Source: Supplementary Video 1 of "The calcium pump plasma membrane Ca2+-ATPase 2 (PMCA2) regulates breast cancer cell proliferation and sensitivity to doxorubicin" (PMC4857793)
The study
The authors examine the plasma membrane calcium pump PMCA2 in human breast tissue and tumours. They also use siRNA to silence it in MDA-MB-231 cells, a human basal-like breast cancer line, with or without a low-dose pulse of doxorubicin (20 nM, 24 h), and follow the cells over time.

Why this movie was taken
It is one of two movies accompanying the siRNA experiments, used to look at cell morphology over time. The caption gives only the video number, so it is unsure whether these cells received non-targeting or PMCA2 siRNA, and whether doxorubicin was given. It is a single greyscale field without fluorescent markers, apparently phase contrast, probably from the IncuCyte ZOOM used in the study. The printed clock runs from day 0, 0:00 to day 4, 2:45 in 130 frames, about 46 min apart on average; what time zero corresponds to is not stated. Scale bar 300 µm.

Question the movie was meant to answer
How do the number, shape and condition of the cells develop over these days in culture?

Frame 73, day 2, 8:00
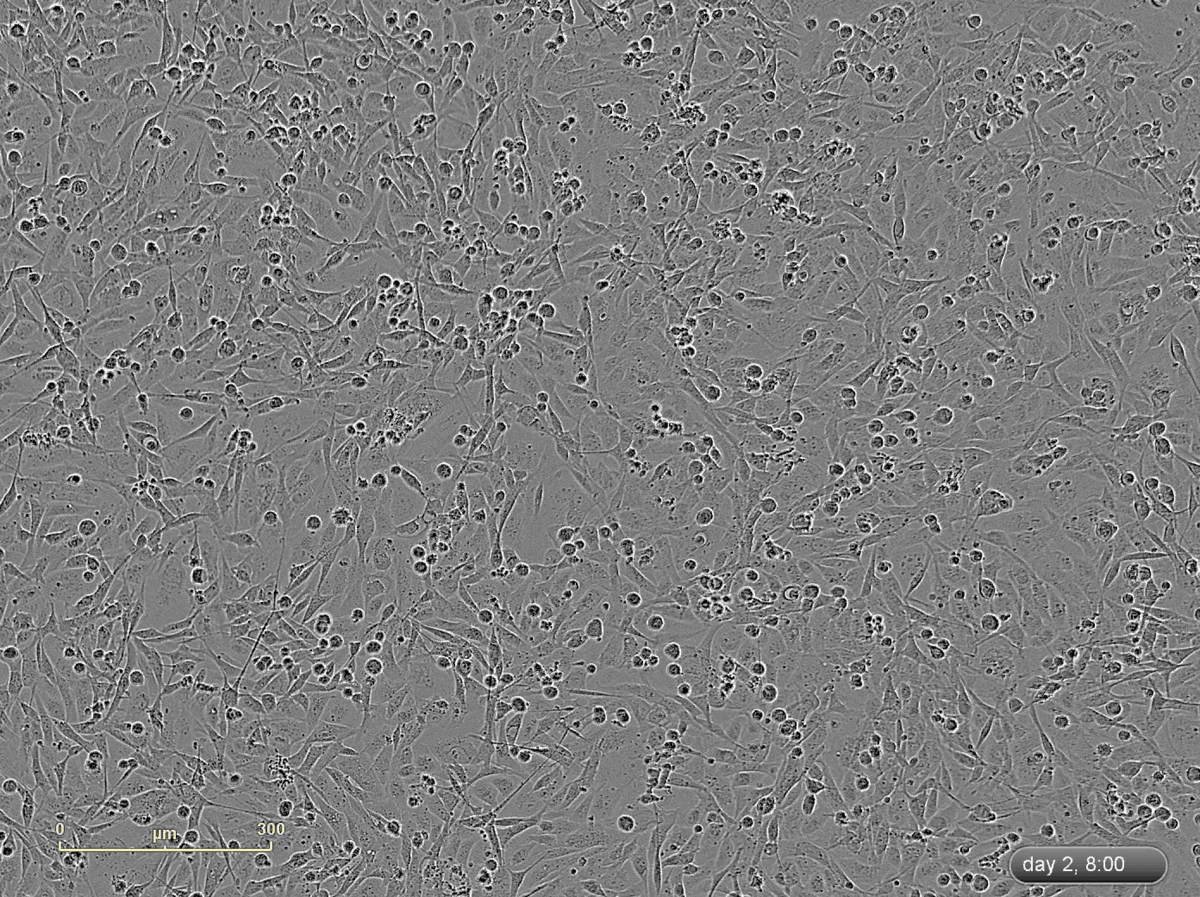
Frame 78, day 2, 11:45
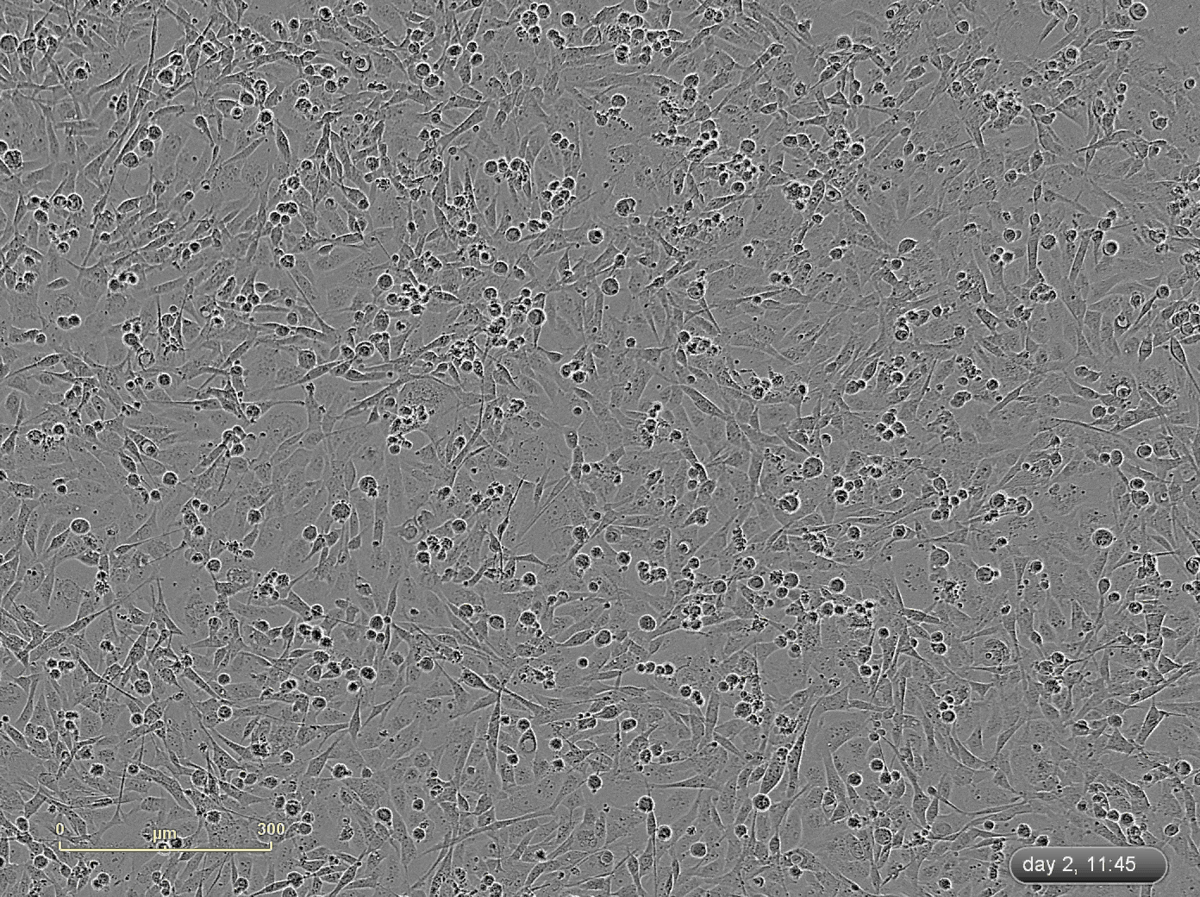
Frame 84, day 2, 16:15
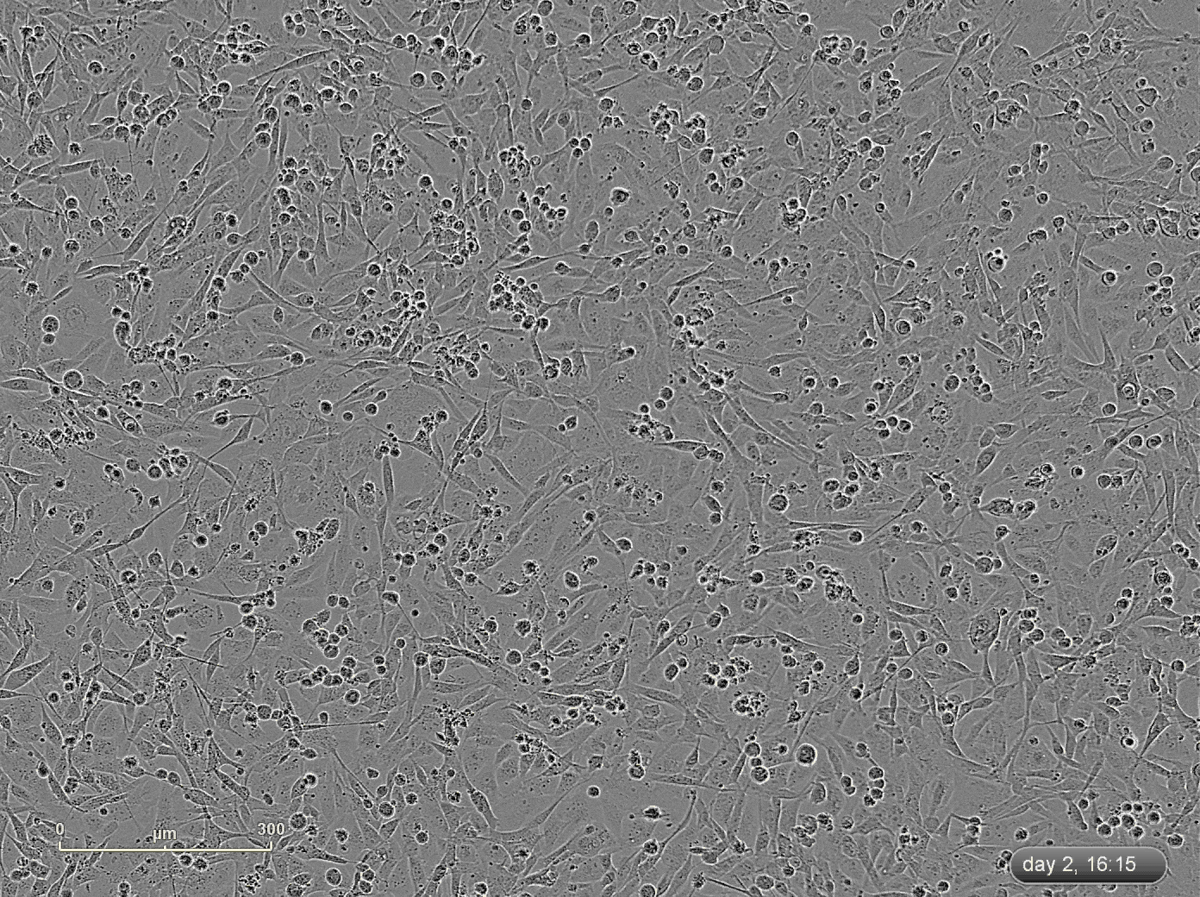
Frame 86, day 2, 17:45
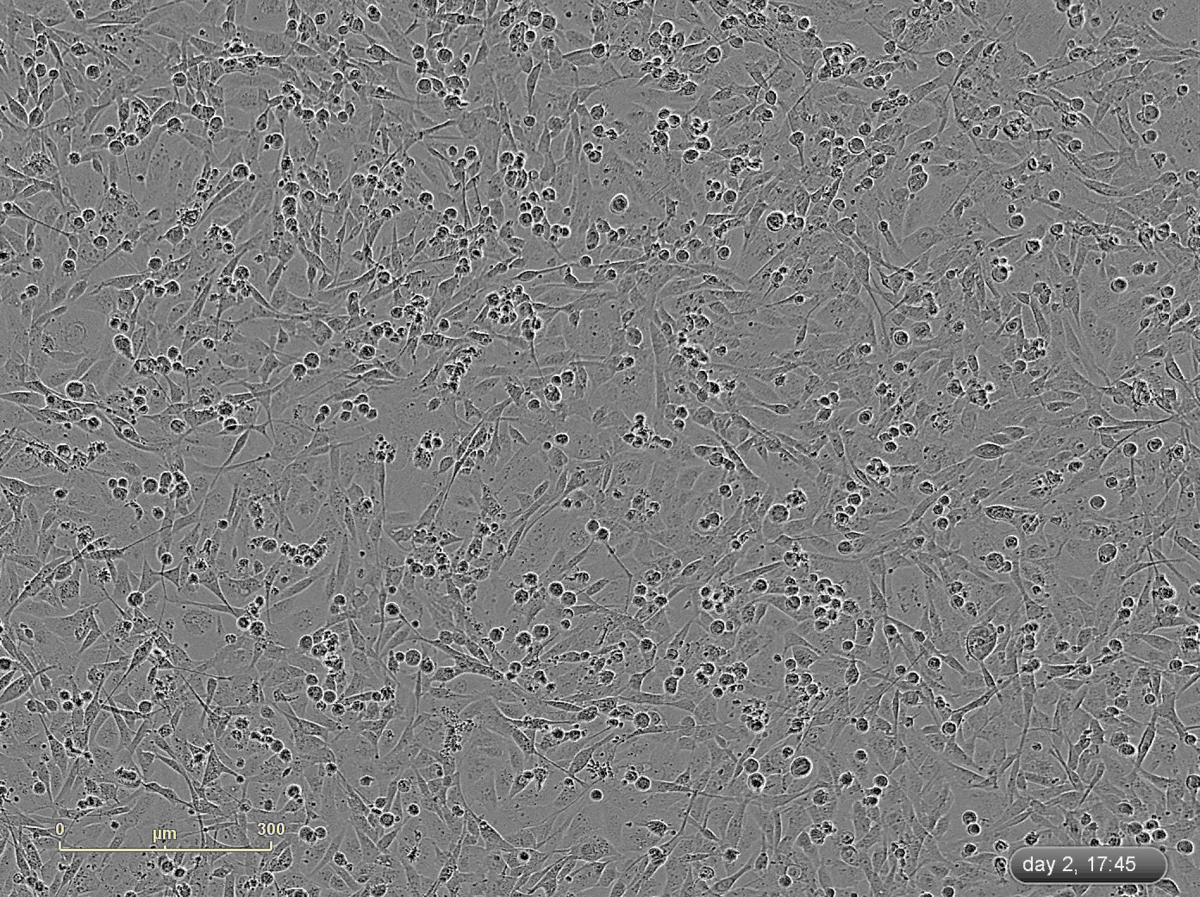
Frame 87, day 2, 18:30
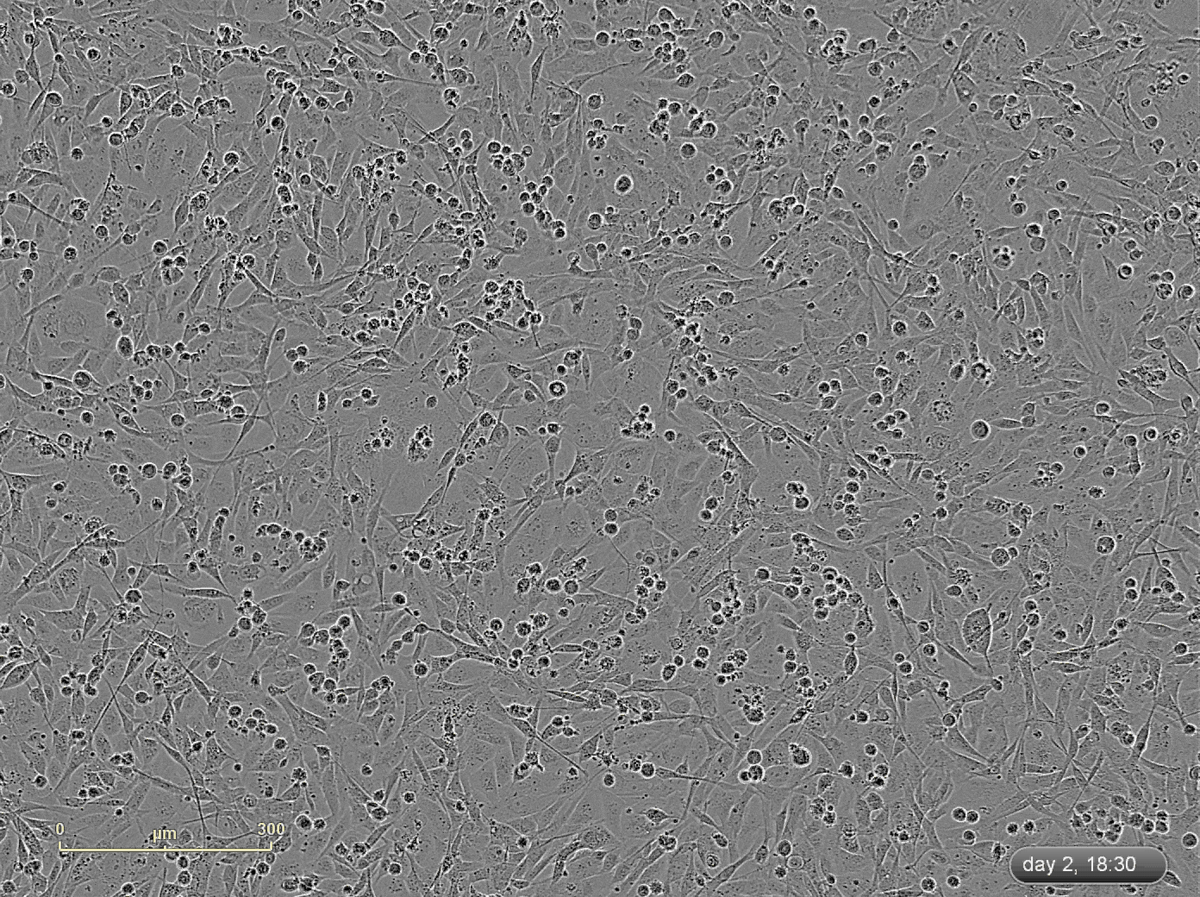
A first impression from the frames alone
A single clump may stay anchored at one site for about 45 hours while repeatedly compacting and loosening. The notes treat the gatherings and separations as separate events. Read in order, the close-ups show a group of round bodies, tens of micrometres to roughly 100 µm across, at nearly the same place from about day 2, 5:45 to the end, while nearby spindles rearrange. It is knobbly at day 2, 17:45, loose at 18:30, compact at 21:30, a row at day 3, 1:15, tight at 5:00 and 17:00, and looser by 20:00. A pile of independent loose cells should drift or disperse. A fixed, pulsating site suggests the clump is held by something beneath it, such as an anchor cell, sticky remains or matrix, and is squeezed and released by motile neighbours. It could be a primitive multicellular mound rather than a set of deaths. Whether the same cells remain in it is unknown.

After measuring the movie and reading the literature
A clump of rounded cells stays put
In a crowded dish of breast cancer cells, one grape-like clump of rounded cells stays at nearly the same spot for about 38 hours; it tightens and loosens once, slowly, rather than repeatedly, and what holds it there is not shown.

Two parts of the proposal failed. The clump does not repeatedly tighten and loosen, and the one release of an attached cell left no measurable mark on its shape. What survives is that one heap of rounded cells stays at one place for a long time.

As this MDA-MB-231 culture crowds, rounded bodies gather among the spindle cells. With stage shifts removed and alignment checked up to lag 20, one grape-like heap stays near x 517, y 298 with a centroid SD of about 8 um in x and 16 um in y. Its site is occupied in 50 of 50 frames. Frame-by-frame views show one continuous heap from about frame 79 to 129, about 38 h; in frames 70-78 separate bodies are still gathering.

Its compactness changes once. A fixed window showed almost no change, but it included neighbours. A mask on the clump alone gives a radius of gyration of 33 um, then 25 um over frames 92-111, then 32 um. Mask area changes with it (r 0.85), so loss and gain of bodies may explain part. The relative variation ties for lowest among nine sites in this movie. The frames listed as tight on day 3 at 17:00-17:45 are as spread as those listed as looser.

Is it anchored? Isolated rounded bodies that could be followed moved as little as large clumps (23.7 versus 20.3 um), so position alone is no proof. Cells do touch it: in frames 106-114 a small flat cell is joined to it by a lengthening thin thread. Two of eight sites viewed in this movie show such drawn-out cells, one picked by eye. But when the thread disappeared at 115-116 the shape step ranked 46th of 50, and loosening had begun earlier. Pulling, adhesion, what lies beneath, and whether the bodies are alive are untested; detached cells of this line can be viable.

The other movie has gatherings but no equally continuous clump at five sites viewed; its arm is unknown and it is sparser.

The source paper says only that silencing gave no morphological promotion of death; Figs 5-8 and the supplement show no clumps. Stable cell heaps on adherent cells are known in myeloma co-culture, and cable-linked aggregates in gels. I judge this a new case of a known kind, of modest interest: most likely a sticky heap of rounded, perhaps partly dying, cells. A death dye and mixed nuclear labels would settle viability and membership.

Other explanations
1. Passive resting heap with no special attachment: about 0.30. For: isolated trackable bodies are equally still; thread loss changed nothing measurable. Against: threads and spindle cells visibly end on the heap.
2. A living multicellular mound that actively compacts: about 0.12. For: one coherent compact phase with lower Rg/sqrt(area). Against: a single swing, smaller in relative size than at most other sites, area changes with it, granular members, no rounding into a spheroid over 38 h. Viability untested.
3. Different clumps at one site: about 0.03 in frames 79-129. It is the right reading for frames 70-78 and for some other high-occupancy sites, such as (342,80).
4. Registration or focus artefact: below 0.02.

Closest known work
Nearest, PMC11057410 (passages read): INA-6 myeloma aggregates on mesenchymal stromal cells stay mostly stable while shedding single cells. Same: rounded cells kept in a heap on adherent cells, with loss of members. Different: viable suspension-type cells in a two-cell-type co-culture; here one line, viability unknown.
PMC4366230 (passages read): tumour aggregates in Matrigel joined by cell cables that contract and move them. Same: thin cell extensions joined to an aggregate. Different: 3D gel, much later times, movement demonstrated; here no effect of thread loss was found.
PMC6590889 (passages read): MDA-MB-231 aggregation in Matrigel using fibroblasts as scaffolds. Same line; different: 3D gel and fibroblasts.
PMC5431940 (passages read): detached MDA-MB-231 cells can be about 95% viable under drug treatment, so roundness is not proof of death.
PMC13768457 (not opened; opening only): compaction of MDA-MB-231 spheroids.
Left as new: one 38 h example in a single-line 2D culture, with one slow tightening and loosening.

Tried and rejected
Repeated pulsing: fixed-window and clump-only Rg compared with other sites; one slow swing only. Squeeze and release: Rg and centroid step at thread loss unremarkable. Special immobility: not found. High occupancy as proof of one lasting clump: rejected, since other sites hold different bodies over time. Fixed-window Rg as the sole measure: rejected, because it masked the compact phase. Thresholded area alone: rejected, since neighbours merge with the mask. Raw-image registration over 10 frames failed (r about 0.013), so chained shifts were used. A check gave no output and was rerun as 17-18. Bodies within the clump were not counted.

